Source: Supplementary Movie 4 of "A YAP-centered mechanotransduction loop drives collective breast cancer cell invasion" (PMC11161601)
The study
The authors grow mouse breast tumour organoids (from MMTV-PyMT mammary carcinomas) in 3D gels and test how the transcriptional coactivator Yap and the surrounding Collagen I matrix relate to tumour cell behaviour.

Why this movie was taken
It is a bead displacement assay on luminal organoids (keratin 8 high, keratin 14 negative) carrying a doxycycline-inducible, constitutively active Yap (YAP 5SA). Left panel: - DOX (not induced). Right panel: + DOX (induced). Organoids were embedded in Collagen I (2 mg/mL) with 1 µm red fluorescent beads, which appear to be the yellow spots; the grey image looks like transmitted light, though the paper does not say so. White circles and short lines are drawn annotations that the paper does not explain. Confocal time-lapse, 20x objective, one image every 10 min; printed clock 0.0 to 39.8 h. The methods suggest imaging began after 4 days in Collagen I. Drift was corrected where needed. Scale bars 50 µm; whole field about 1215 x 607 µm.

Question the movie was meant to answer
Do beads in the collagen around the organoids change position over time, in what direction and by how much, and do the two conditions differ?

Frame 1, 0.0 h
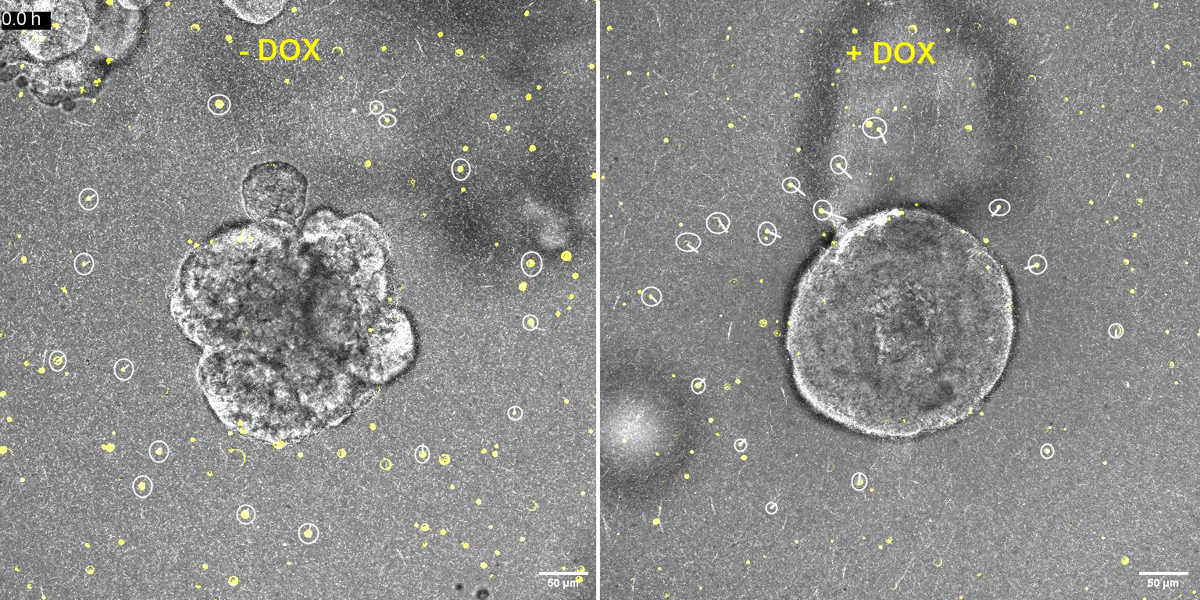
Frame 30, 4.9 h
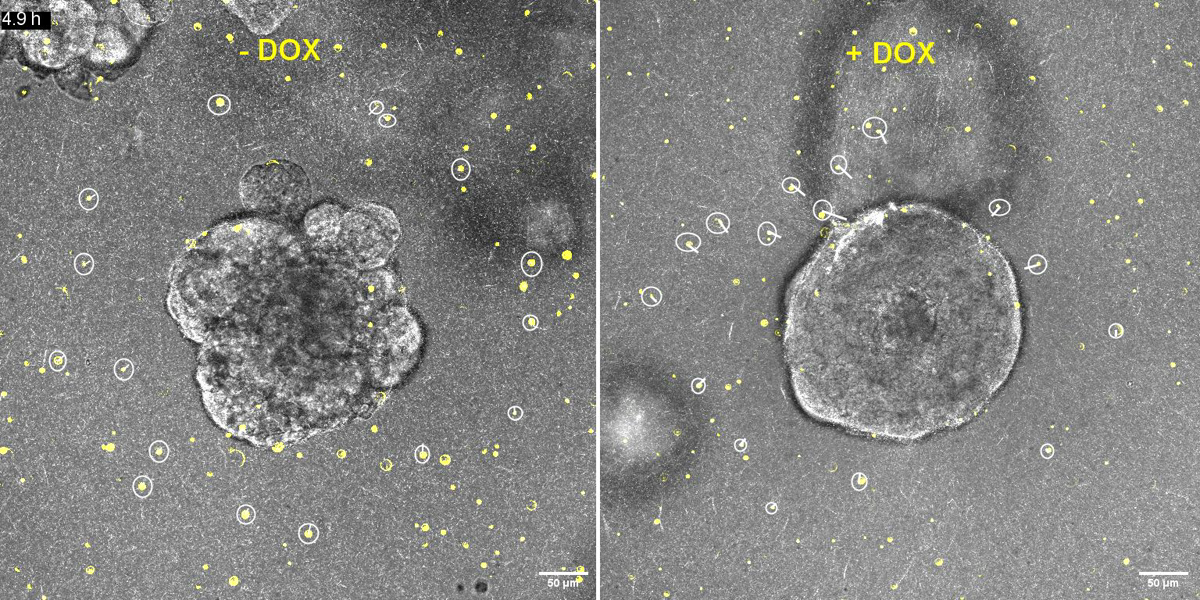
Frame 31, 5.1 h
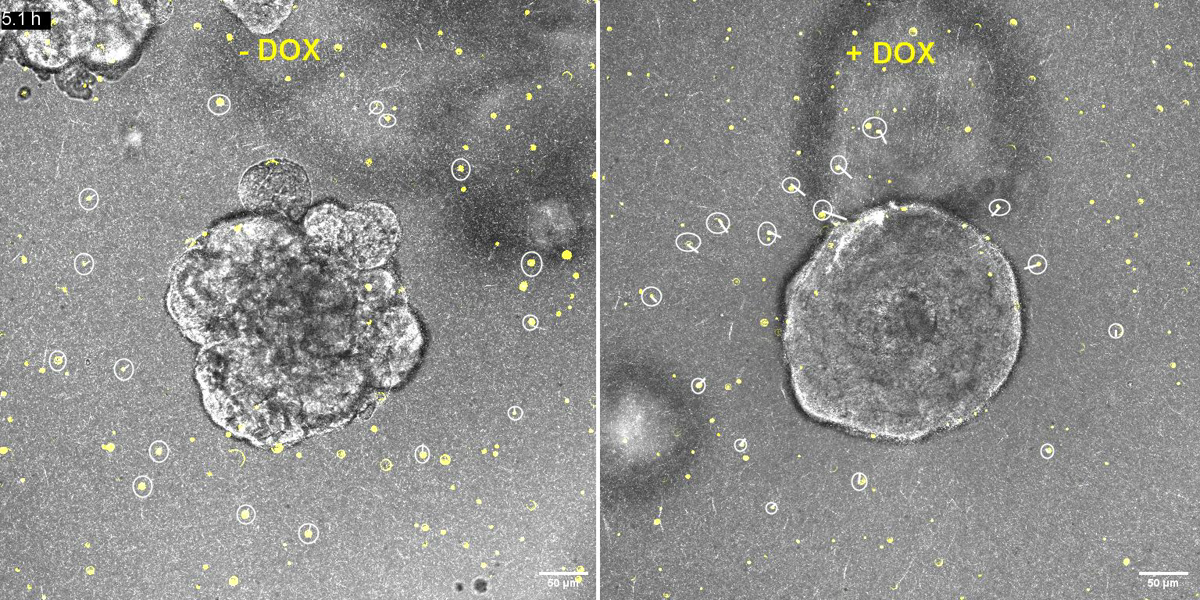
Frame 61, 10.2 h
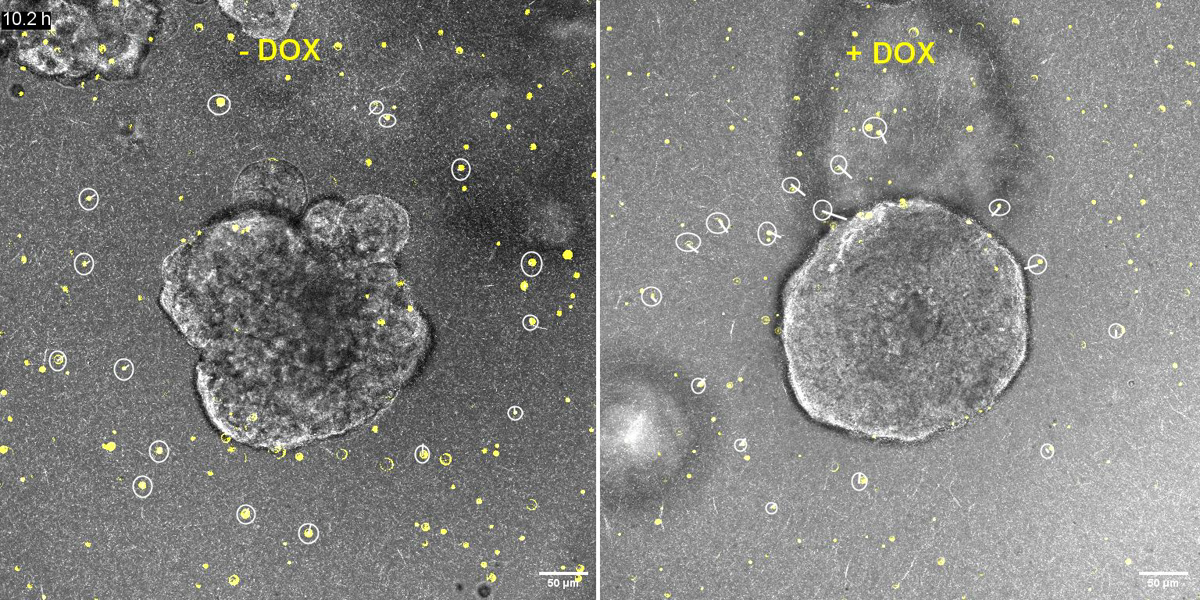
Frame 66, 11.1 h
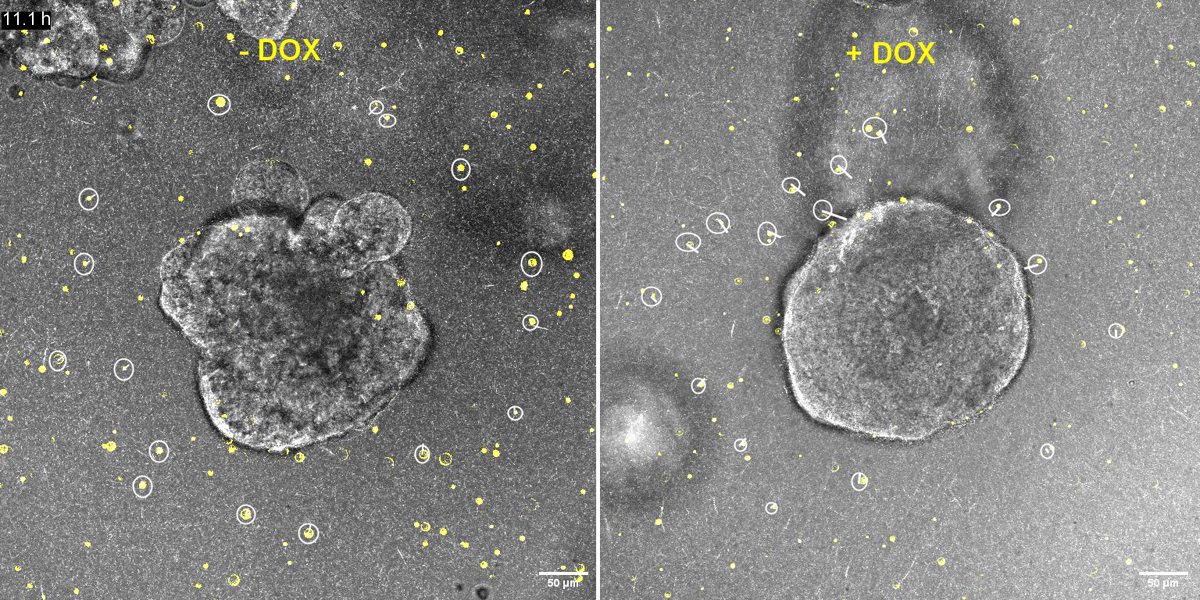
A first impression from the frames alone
Tissue expands into the gel while nearby beads are overtaken or move inward instead of being pushed out. Seen in the close-up: the margin advances over several beads that started just outside it, while nearby beads beyond it stay put or move slightly toward the tissue. Established: a mass growing in an elastic gel should push the matrix outward. Inference: advance without outward strain suggests that cells locally degrade or part the collagen, pull fibres while moving over them, or spread at another depth from the beads. Low net bead displacement therefore need not mean low force, because growth push and traction could cancel. This changes how the - DOX control is read.

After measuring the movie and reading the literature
Tumour organoid expands while surrounding gel moves inward
In one control mouse breast tumour organoid filmed for 40 hours, the edge advanced about 29 micrometres into the collagen gel and gained on every nearby bead that could be tracked, while gel further out was hardly pushed and later moved towards the tissue.

Depth and cause could not be tested: there is no z-stack, no collagen or protease image and no inhibitor. What follows is one -DOX organoid in one plane.

A mass growing in an elastic gel should push the gel away. Here the outline enlarges by 63% and the rim advances a median 28.6 um, on the right, below and left alike. Of nine beads starting 43-106 um away, eight end more than 1 um inward, one is nearly still and none moves out, where simple elastic growth predicts 11-20 um outward. Texture tracking, which does not use beads, shows about zero motion at 60-90 px by frame 94 and about 5 um inward at the end. An injected outward push is about 85% recovered close to the rim.

Near the edge the first reader's picture needs narrowing. In a census of 14 tracks within 40 um, the margin gained on all 14 and half end inside the outline, but five moved outward (one by 18 um), six inward and three stayed. The difference follows time: tracks starting by frame 14 are outward or still, those starting from frame 34 on are inward or still. Texture shows the same order: a weak push in the first 5-6 h, little motion until about 16 h, then inward motion while the edge still advances. Thin flat sheets appear at the rim at about 27-32 h.

Several results count against a simple reading. A common shift of about 4 um inflates inward motion below the organoid; removing the median bead shift reduces it to 1.5-3.3 um at 40-110 um. Five beads far to the right move 2-3 um outward. Most near beads change apparent size, so tissue may partly pass over beads at another depth; one bead on the left stays compact while overtaken. Local clearing, parting or compaction followed by traction fits best, at about even odds; proteolysis is untested.

The paper plots only displacement towards the organoid and calls the control minimal; Fig. 2 shows luminal organoids as smooth, 2/82 invasive. My result does not refute the Yap claim: the fitted inward term is larger in + DOX (7.2 against 3.6 um at 40-60 px), although by sector this holds only on the left (10.9 against 4.8), not on the right (3.4 against 4.0) or below (4.2 against 5.7). The second phase does not repeat in + DOX, whose edge stops.

Tissue moving out while gel moves in is already known in glioblastoma spheroids and fibroblast spheroids. This is a new case of that kind, in one organoid.

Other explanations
1) Depth/projection: the outline is transmitted light, so tissue may overhang or pass over beads at another depth, especially the late sheets. FOR: most census tracks change apparent size; some become rings while a neighbour refocuses; focus changes around frames 65-95; the best in-plane bead on the left is faint at frame 1 and only trackable from about frame 45-55. AGAINST: that bead then stays compact (5-6 px) while overtaken; advance is already 9.6 um by frame 64; texture in the imaged plane is also unpushed. About 30% as main cause. Not excluded.
2) A soft zone or cavity left after 4 days in culture and refilled. FOR: displacement is confined near the edge. AGAINST: texture looks continuous up to the edge. About 10%.
3) Growth push balanced by traction, no clearing. FOR: early outward, then neutral, then inward beads are what a growing traction would give. AGAINST: beads are overtaken, and balance over a range of distances is needed. About 10%.
4) Drift or neighbouring organoids: a common shift (+1.9,-3.5 um) inflates inward motion below; it cannot make right, left and lower sectors all inward. Rejected as the full account.

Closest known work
Nearest: PMC11069407 (opened, passages): glioblastoma spheroids made to expand in collagen: surface outward, gel inward, matrix accumulating at the surface. Same combination; differs in cell type, drug-induced swelling, soon after embedding.
PMC13639091 (opened, passages): fibroblast/co-culture spheroids expand while beads move inward; expansion and contractility fall with GM6001. Same combination plus protease test; mesenchymal, strand invasion.
Left as new: only the cell type (a luminal mammary tumour organoid described as non-invasive, uninduced for active Yap) and the sequence weak local push, neutral, then inward over 40 h, in one organoid.
PMC7854660 opened, no relevant passage returned. PMC8115695, PMC7192581, PMC4896628: search openings only.

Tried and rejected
Drift alone. Dark debris as fixed reference: inconsistent shifts, not used. +DOX bead tracks: only 6 full, so texture used. Movie 3 segmentation failed. Insensitive texture tracking: tested by injection. Simple overtaken-in-place reading of the near-edge beads: narrowed by the census. My first count of 8 of 10 beads mixed an 18-um bead with the far ones; it is now 8 of 9 at 43-106 um plus the near census.

